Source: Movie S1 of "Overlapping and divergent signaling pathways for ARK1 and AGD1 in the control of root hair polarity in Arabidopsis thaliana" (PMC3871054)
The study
Root hairs are tubular outgrowths of single root epidermal cells that grow at one end. The authors compare Arabidopsis mutants lacking ARK1, a kinesin with armadillo repeats, or AGD1, an ARF-GAP, alone and combined with other root hair mutations, and film fluorescent markers in living root hairs.

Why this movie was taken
It is the wild-type reference for films of the same marker in ark1 mutant root hairs. The plant (Col-0) expresses EYFP-RABA4b, a yellow fluorescent fusion to a small GTPase that labels trans-Golgi compartments/secretory vesicles; brighter grey means more EYFP signal. Single panel, one growing root hair, no drug treatment. Spinning-disc confocal, 63x water-immersion objective; each frame is a projection of optical sections 1 µm apart. Stacks in the study were taken every 30 s to 1 min; the printed clock (h:min:s) runs from 0 to about 58 min over 61 frames. No scale bar in the frames.

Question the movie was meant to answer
Where is the EYFP-RABA4b signal in a wild-type root hair, and does its position or intensity change over about an hour?

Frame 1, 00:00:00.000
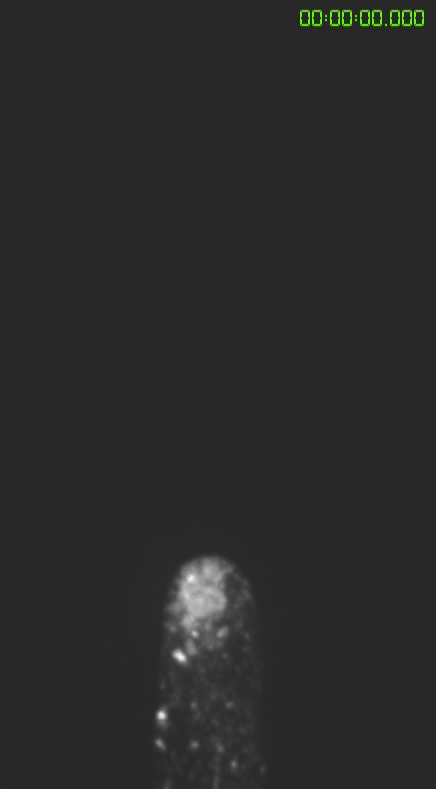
A root hair is one epidermal cell that lengthens only at its dome-shaped tip. In tip-growing cells generally, Golgi-derived vesicles carry membrane and cell-wall polysaccharides to the apex, where they fuse with the plasma membrane while turgor stretches the soft new wall. Actin, a tip-focused calcium gradient and ROP GTPases keep delivery local, and microtubules help to keep its direction stable. RABA4b, a Rab GTPase on trans-Golgi compartments and secretory vesicles, marks this supply. The wild-type film asks whether the apical pool holds its place and strength for an hour, the baseline for judging hairs without the ARK1 kinesin.

At time zero this cell is already polarized: EYFP-RABA4b membranes crowd into a dense cloud filling much of the dome and the region just behind it, too packed to resolve as single vesicles. The cloud is weaker on one flank, perhaps because a larger organelle or vacuole strand excludes vesicles there, or because delivery is briefly biased. Farther back, the shank holds only scattered puncta, a few very bright and lying near one side; these are probably trans-Golgi compartments or vesicle clusters, with vacuole likely occupying the dark space between. Such an apical pool is what a growing hair should have, but one frame cannot show elongation or fusion.

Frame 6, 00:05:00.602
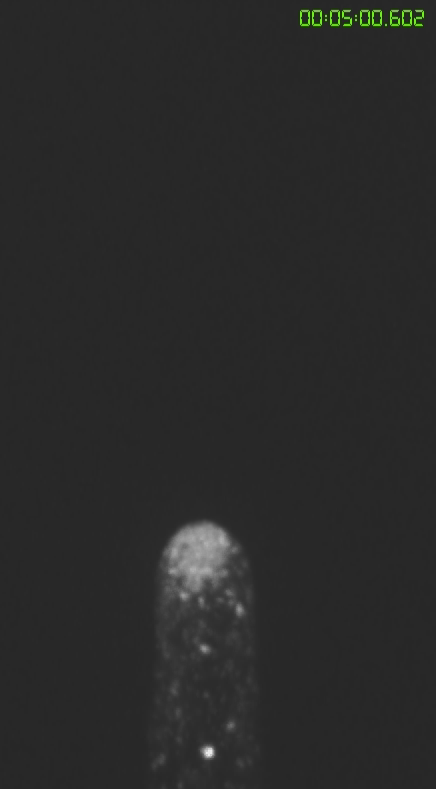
The root hair is now visibly elongating: its dome has advanced by about a third of a hair width in five minutes, and the EYFP-RABA4b pool has travelled with it. The apical pool was briefly lost and recovered. At about 1 min it stretched back into the shank with a faint strand behind it, the dome's RABA4b signal fell to about half, and the tip hardly advanced. By 2 min RABA4b membranes formed a shallow cap against the apex at their former brightness, and the cap then deepened into a compact, more symmetrical cloud while the tip advanced steadily. That pairing fits growth following vesicle supply, but it is a single episode, and the dim apex made the edge harder to place. In other wild-type root hairs RABA4b at the tip also disappears and returns at random, without matching growth over such short times [PMC3792037].

The earlier weak flank was transient, arguing against a fixed obstruction. Shank puncta rearrange every minute, too fast to track at this sampling; they probably ride actin-myosin streaming, while local actin and calcium probably retain vesicles at the tip.

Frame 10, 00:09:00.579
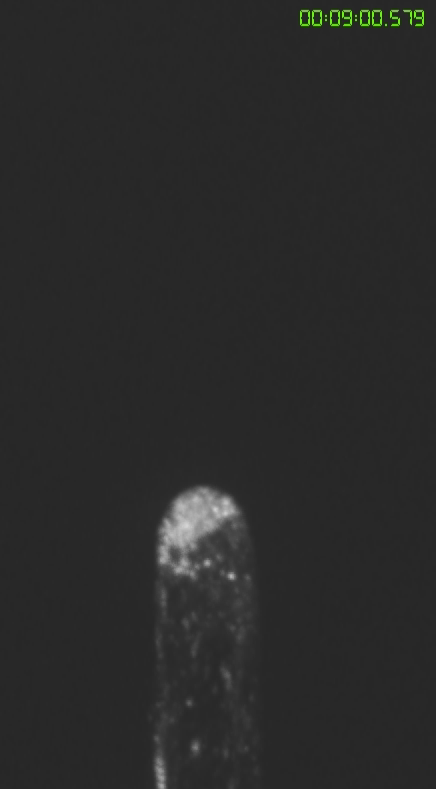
The root hair keeps elongating straight and at a nearly even pace, about a third of a hair width in four minutes, while its RABA4b pool is reorganized behind the apex. At 6 min the pool was a compact cap; by 8 min it trailed back along one flank, and now it has a sharp, slanting rear border, with a small dark gap where an organelle probably excludes vesicles. The extreme tip stays filled throughout and the dome remains symmetric. So the pool's overall shape does not set growth from minute to minute, which weakens the earlier pairing; a filled apex may be enough.

The slant probably reflects streaming or a vacuole lobe pressing forward on the other flank, though neither is labelled. Larger RABA4b bodies gathered behind the pool at 7–8 min, perhaps trans-Golgi compartments supplying it. By 8–9 min some shank signals lie in lengthwise streaks, consistent with transport along actin cables; the beaded streak at the shank's edge may be one compartment moving between optical sections.

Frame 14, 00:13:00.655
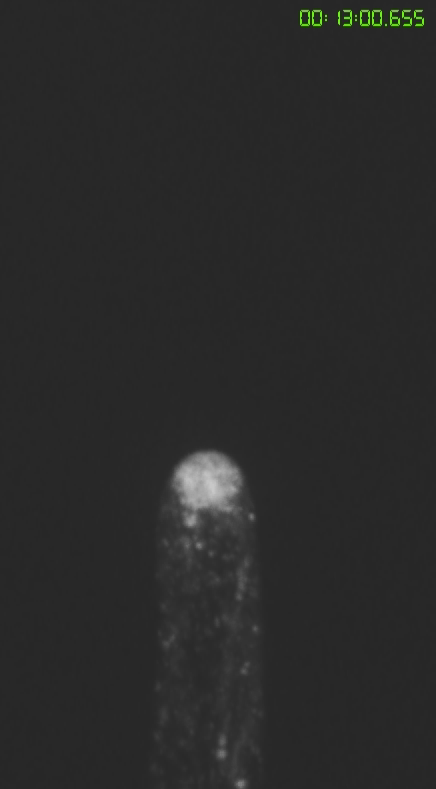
The root hair keeps lengthening at an almost constant rate, about a third of a hair width in four minutes, with similar advances each minute, while its RABA4b pool is remodelled from the rear. The slanted pool shortens by 10 min, sends a wedge back along the hair's middle at 11–12 min, then rounds into a compact ball filling the dome at 13 min. Its front stays packed against the apex throughout, which supports the idea that a filled apex matters more than the pool's overall shape. The slant lasted only minutes, so streaming or shifting organelles probably mould the rear border while vesicle retention holds the front.

Behind the pool, one large, bright RABA4b body appears in the shank at each of 10, 11 and 12 min, but none is there at 13 min. It could be one trans-Golgi compartment or several passing through; nothing shows it joining the pool. Fine lengthwise streaks at 11–12 min again suggest traffic along actin-supported cytoplasmic strands around a vacuole.

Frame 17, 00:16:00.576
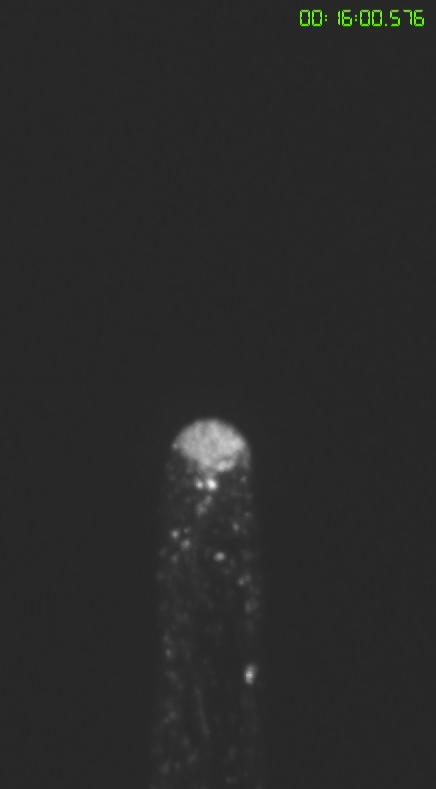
The root hair is growing faster: it adds about a third of a hair width in three minutes, in nearly equal one-minute steps, roughly a fifth quicker than between 5 and 13 min. Meanwhile, the rounded RABA4b pool draws out into a central wedge at 14 min, leans toward one flank at 15 min, then shortens to a shallow cap at 16 min. The dome's RABA4b signal has risen only slightly, if at all, so the quicker growth has no clear counterpart in the size or brightness of the vesicle pool; faster vesicle turnover or a softer wall could explain it, but neither is reported here. The repeated return to a filled dome suggests that vesicle retention at the front persists while streaming or organelles reshape the rear.

As the cap shortens, bright RABA4b bodies stand out just behind it. They could be trans-Golgi compartments arriving or membranes leaving the pool in the return flow. A large body in the shank at 15 min and another farther back at 16 min may be one compartment carried rootward, a reminder that traffic probably runs both ways, but one-minute sampling cannot confirm its identity.

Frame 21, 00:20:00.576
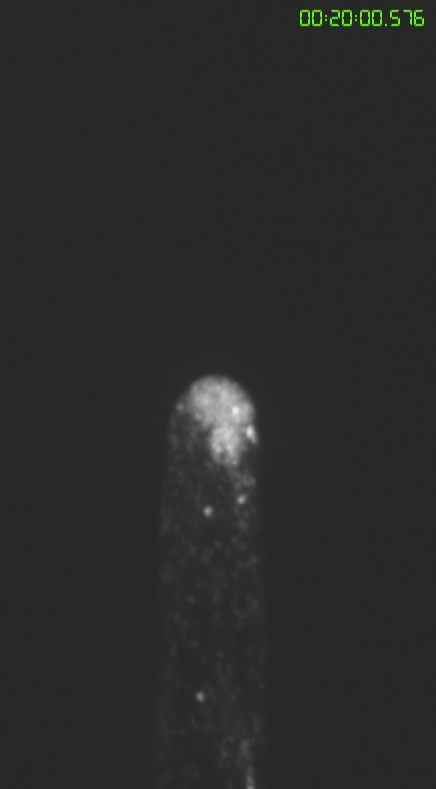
The root hair keeps its tip growing at the same even pace, a little under half a hair width in four minutes, although the rear of its RABA4b pool is reshaped every minute. RABA4b membranes fill the dome at 17 min, trail back along one flank from a ragged border at 18 min, and form a central wedge at 19 min. By 20 min they make a lobe behind the apex, while the opposite shoulder has thinned. Since the extreme tip stays occupied and the hair does not visibly turn, vesicle supply to the very apex probably matters more than symmetry behind it.

At 18 min the trailing finger lines up with a long, beaded streak down the same flank, probably fast traffic along actin cables blurred or repeated across optical sections. Its direction is unknown. Bright RABA4b bodies now overlap the pool's rear and sides at 18–20 min, so trans-Golgi compartments may enter the pool's margin, but the projection could merely superimpose them.

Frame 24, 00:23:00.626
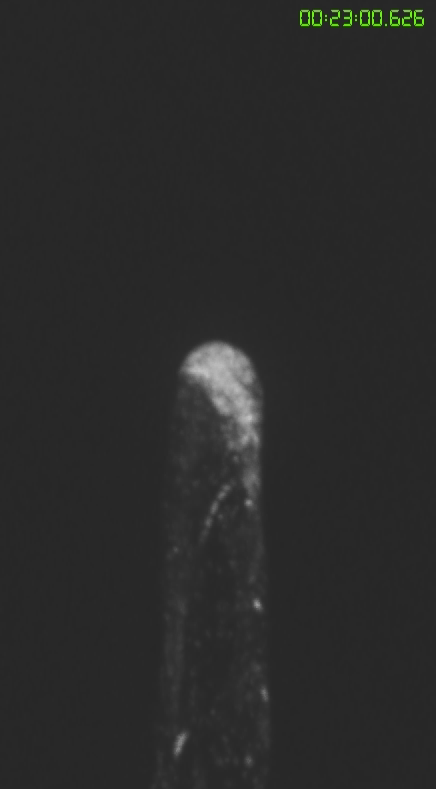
The root hair keeps extending straight, by about a third of a hair width in three minutes and in nearly equal steps, as its RABA4b pool passes through three shapes. At 21 min it is a broad cap with clumps fraying from its rear, at 22 min a ball, and now a slanted mass trailing far back along one flank. A slant like that at 9 min has therefore returned after symmetric phases, but on the opposite flank, which favours recurrent streaming or organelle movement over a lasting change in polarity. The apex remains filled.

At 22 min a very bright RABA4b body touches the ball's rear and another lies just behind it. Neither is distinct a minute later; they may have merged, dispersed or moved away. The curved row of evenly spaced beads now crossing the shank is probably one fast compartment caught in successive optical sections, though several on one track would look alike. Its arc suggests an actin-supported strand running obliquely, beyond the lengthwise routes seen earlier.

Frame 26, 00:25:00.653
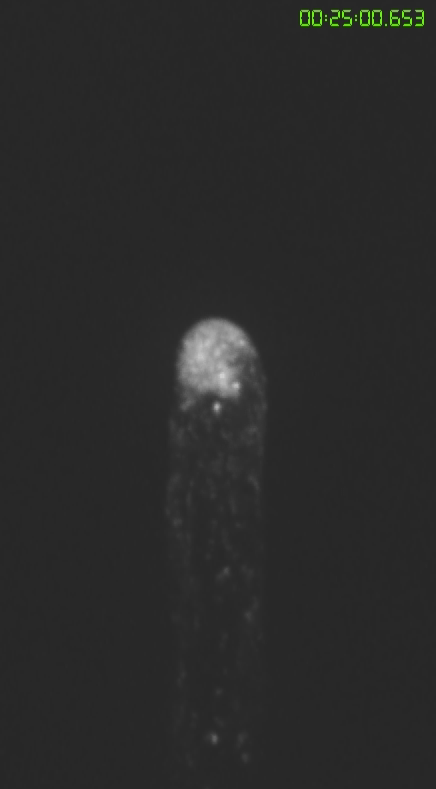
The root hair keeps its straight, even growth, adding about a quarter of a hair width in two minutes, while the bias of its RABA4b pool switches flanks. The long tail at 23 min is gone by 24 min, leaving a compact mass with a ragged rear; by 25 min the pool is deeper on the opposite flank and thinned on the one the tail had followed. The tail's membranes could have been drawn forward or dispersed rootward. Such a quick reversal without any turn strengthens the view that streaming or organelles shape the rear, while retention at the filled apex probably keeps growth on axis.

The beaded arc does not persist to 24 min, which fits one fast compartment better than a stable row, though a passing train remains possible. At 25 min, bright RABA4b bodies sit in the pool's rear and just behind it, perhaps trans-Golgi compartments, and faint lengthwise streaks across the shank suggest traffic along many cytoplasmic strands at once.

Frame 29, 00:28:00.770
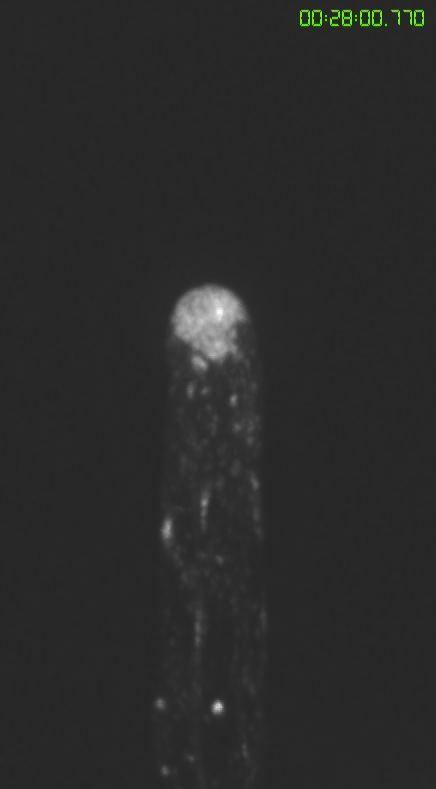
The root hair keeps its even tip growth, adding a little over a third of a hair width in three minutes, while its RABA4b pool narrows at the rear and then shortens. At 26 min the pool tapers into a thin, beaded tail along the hair's midline, as expected if membranes funnel along a central actin-supported strand, either into the pool or out of it in the return flow. By 27 min the tail is gone, leaving a shallow cap with a central stub and clumps behind it; by 28 min the pool is compact again, and growth has not faltered.

As the pool shortens, more RABA4b bodies populate the region behind it, and by 28 min bright bodies and lengthwise streaks extend down the shank. They could be arriving compartments or membranes shed from the pool. One bright body now lies well forward within the dome, perhaps a trans-Golgi compartment straying into the vesicle-rich zone, although the projection hides its depth.

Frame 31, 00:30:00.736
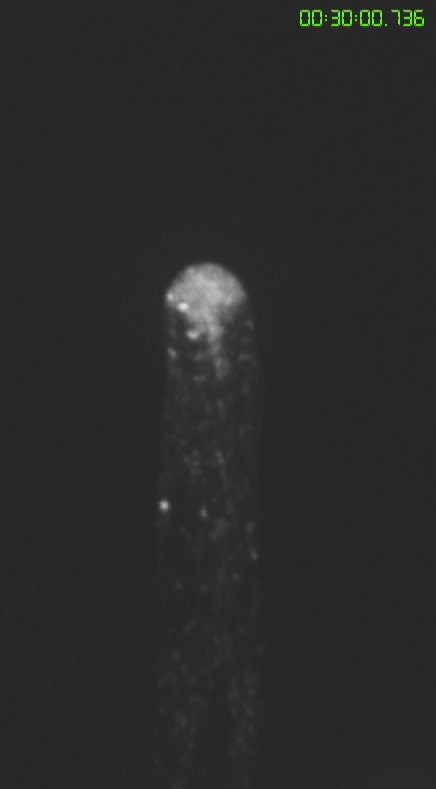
The root hair keeps its even, straight growth, about a quarter of a hair width in two minutes, even as its RABA4b pool sends out the longest clear tail yet. At 29 min the pool funnels into a smooth strand running about one and a half hair widths down the shank, slightly off the midline. Unlike the beaded tail at 26 min, this looks like many small vesicles packed along an actin-supported cytoplasmic strand. In many tip-growing cells, a central stream returns unused vesicles rootward, so this is probably return flow, though inward supply would look the same.

By 30 min only a short, patchy stub remains behind a shallower cap, yet the apex is still filled. The stream is therefore brief and does not empty the front. A bright RABA4b body lies inside the dome at 28 and 29 min, on opposite sides of the axis; by 30 min bright bodies sit at the pool's rear margin. If they are trans-Golgi compartments, they can enter the dome without lodging there, but their identities cannot be followed.

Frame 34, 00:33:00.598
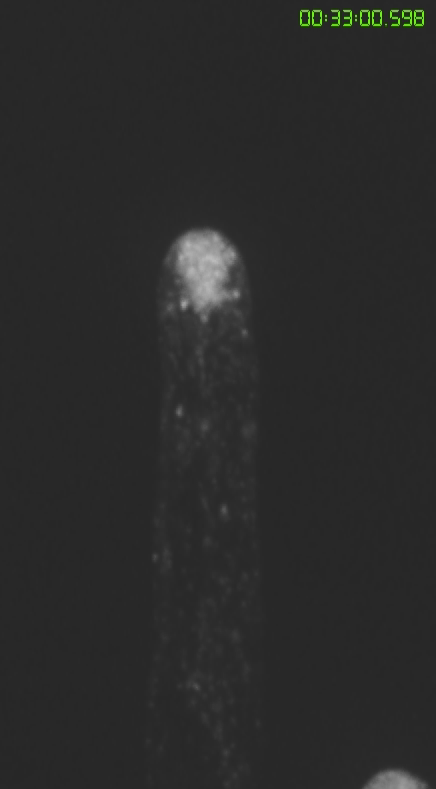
The root hair keeps its even, straight growth, a little over a third of a hair width in three minutes, while its RABA4b pool contracts toward the axis. At 31 min vesicles fill the dome from flank to flank and a thin strand again runs rootward off the midline, so the stream at 29 min was not a single episode. By 32 min it has shortened to a stub, and by 33 min the pool is a tapered core with both shoulders thinned. A faint gap just beneath the apex at 32 min, where the frontal signal drops by about a quarter, fills within a minute without slowing growth. Neither full shoulders nor an unbroken pool behind the apical membrane is therefore needed from one minute to the next; vesicles already docked or fused at the apex may bridge such gaps, though the movie cannot show them.

Bright RABA4b bodies flank the core's rear at 33 min, perhaps trans-Golgi compartments. A neighbouring hair's advancing tip has now entered view, also filled with RABA4b, so apical enrichment is not peculiar to this cell.

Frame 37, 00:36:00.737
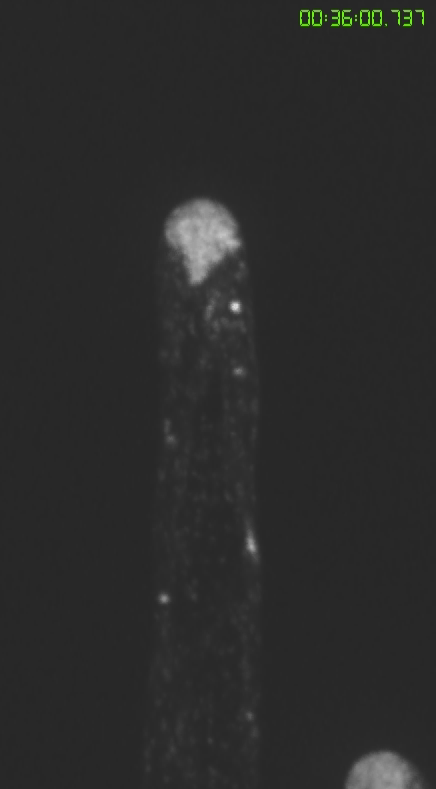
The root hair keeps its even, straight growth, about a third of a hair width in three minutes, while its RABA4b pool refills the shoulders. One shoulder is occupied again by 34 min and both by 35 min, so their thinning at 33 min was brief and did not mark a lasting narrowing of the supply zone.

At 35 min the pool is a broad cap with a ragged clump nearly detached behind it, and at 36 min one mass again tapers to a point off the midline. The clump could be vesicles leaving in the return flow or a batch being drawn forward; the rejoined wedge does not show which. Either way, the front stays filled, so vesicles there are probably held more firmly than those behind.

At 35 min, streaks and an elongated bright body line one flank of the shank, suggesting traffic along peripheral actin cables. A bright RABA4b body behind the wedge at 36 min may be a trans-Golgi compartment. The neighbouring hair also advances with a filled dome.

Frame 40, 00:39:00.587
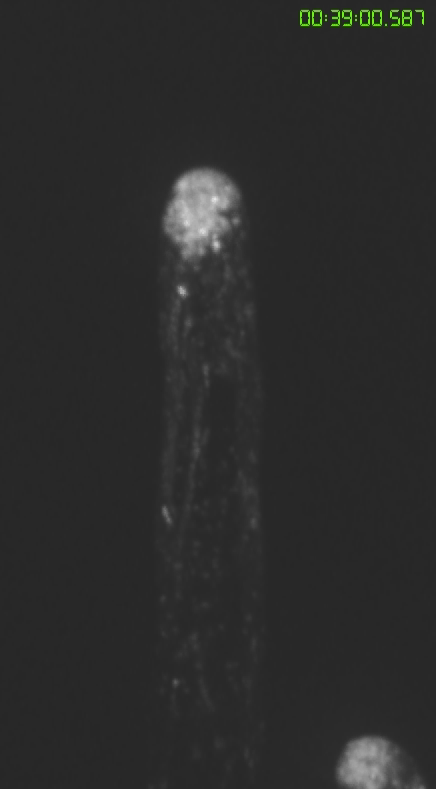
The root hair keeps its even, straight growth, about a third of a hair width in three minutes, while its RABA4b pool leans to one flank and then rounds up. The wedge thickens into a blunt stub with a faint strand behind it at 37 min, slants along one flank at 38 min, and is compact by 39 min, with the opposite shoulder still thin. The apex stays filled.

At 38 min RABA4b signal in the upper shank is largely confined to bands along the two flanks, around a long dark space. This is probably a vacuole lobe, though the unlabelled nucleus could also exclude it. A smaller gap beside a lengthwise strand remains at 39 min, supporting the idea that large organelles channel traffic and help shape the pool's rear.

Several bright RABA4b bodies dot the pool's rear and thin side by 39 min, perhaps trans-Golgi compartments. The neighbouring hair also advances, and its pool becomes one-sided too, so such asymmetry is not peculiar to this cell.

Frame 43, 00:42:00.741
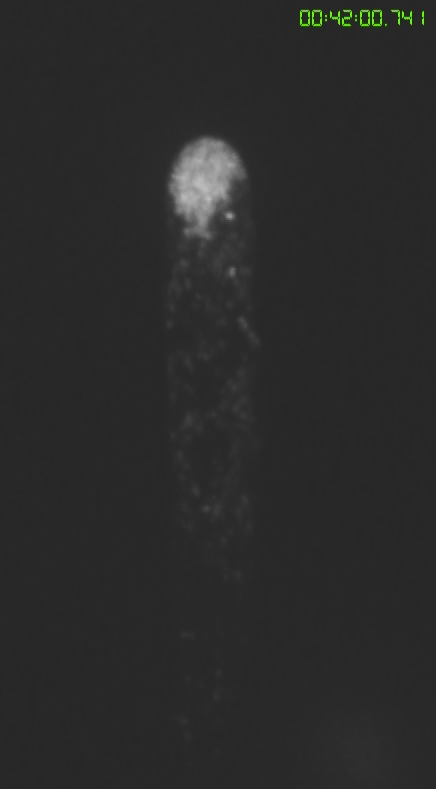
The root hair keeps its even, straight growth, about a third of a hair width in three minutes, while its RABA4b pool drains to one flank and then gathers again. At 40 min the pool trails down that flank with clumps breaking from its rear, and the opposite shoulder holds only separate bodies. By 41 min the trailing mass is a smooth, tapering tail, aligned with a streak running several hair widths down the same side. This suggests that the tail and shank share a peripheral actin-supported route, though direction remains unknown. By 42 min the pool is compact, with a short stub behind it and a filled apex.

The shank's dimming at 42 min is probably not a loss of RABA4b compartments: the neighbouring hair disappears at the same moment, so the imaged depth has likely shifted. The flank streak's disappearance is therefore uncertain too, but the bright dome shows that apical enrichment persists.

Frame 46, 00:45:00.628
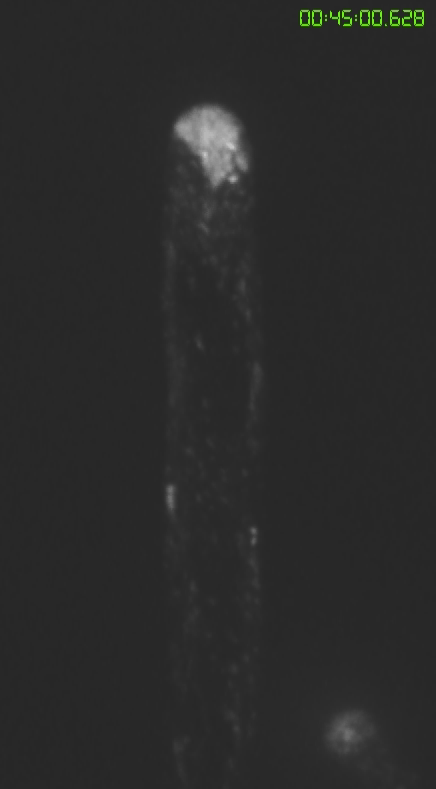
The root hair keeps its even, straight growth, about a third of a hair width in three minutes, while its RABA4b pool switches flanks again. At 43 min vesicles fill the dome and a loose, patchy plume trails behind along the axis. By 44 min the plume has given way to a dense, blunt core behind the cap, perhaps gathered forward, though dispersal and fresh supply would look alike. By 45 min the pool is a smaller cap with a wedge on the flank that was thinner at 42 min, yet the apex stays filled and growth does not slow.

Bright RABA4b bodies border the wedge, perhaps trans-Golgi compartments. In the upper shank, signal again lines both flanks around a dark interior, as at 38 min, probably because a vacuole lobe confines traffic to peripheral cytoplasm. The neighbouring hair is faint at 43 and 44 min and only partly back at 45 min, about half as bright as at 41 min, which supports a depth shift as the cause of the dimming at 42 min and means the depth has not fully recovered.

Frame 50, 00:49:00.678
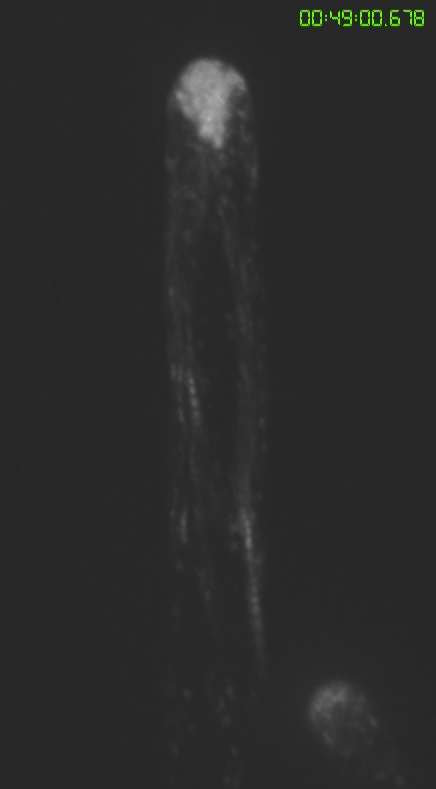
The root hair keeps its straight growth in even steps, about half a hair width in four minutes, while two streams of RABA4b traffic become clear behind the pool. The pool is a compact cap at 46 min and fills both shoulders by 47 min. At 48 min a dark gap, probably an organelle, indents one flank as a tail slants toward the other; by 49 min the gap is gone and a wedge tapers near the axis. The apex stays filled throughout.

By 49 min faint strands diverge from behind the wedge and pass either side of a long, pointed dark space, probably the front of a vacuole. Beaded streaks farther down both sides suggest fast compartments on actin-supported strands, though their direction is unresolved. This arrangement would let divided shank traffic meet or leave the pool near the axis, which could explain its recurring wedge.

A very bright RABA4b body behind the pool at 46 min has no clear successor at 47 min.

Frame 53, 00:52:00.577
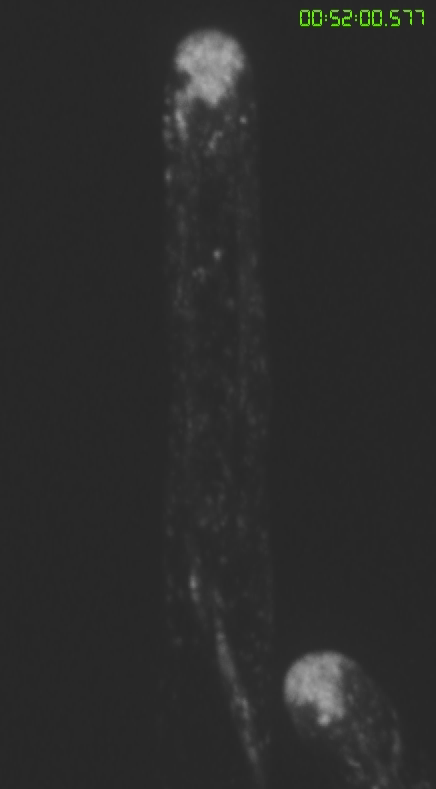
The root hair keeps its even, straight growth, about a third of a hair width in three minutes, while its RABA4b pool again trails a stream and then shortens. The wedge leans to one flank at 50 min. At 51 min a faint, nearly straight strand runs about three hair widths rootward from the blunted pool, slightly off the midline; by 52 min only a short stub and an elongated body on one flank remain behind a compact cap. The stream resembles the one at 29 min but reaches about twice as far, and is probably recurring return flow, though inward supply remains possible. The apex stays filled throughout.

The paired streams around a dark space at 49 min give way to scattered puncta within a minute, so that layout was temporary; cytoplasmic strands and vacuole lobes probably rearrange continually. By 52 min a long streak crosses the shank obliquely far behind the tip, perhaps traffic on a new actin-supported strand.

The neighbouring hair, brighter probably because of focus, also advances, and its one-sided pool clears part of its rear by 52 min while its apex stays filled.

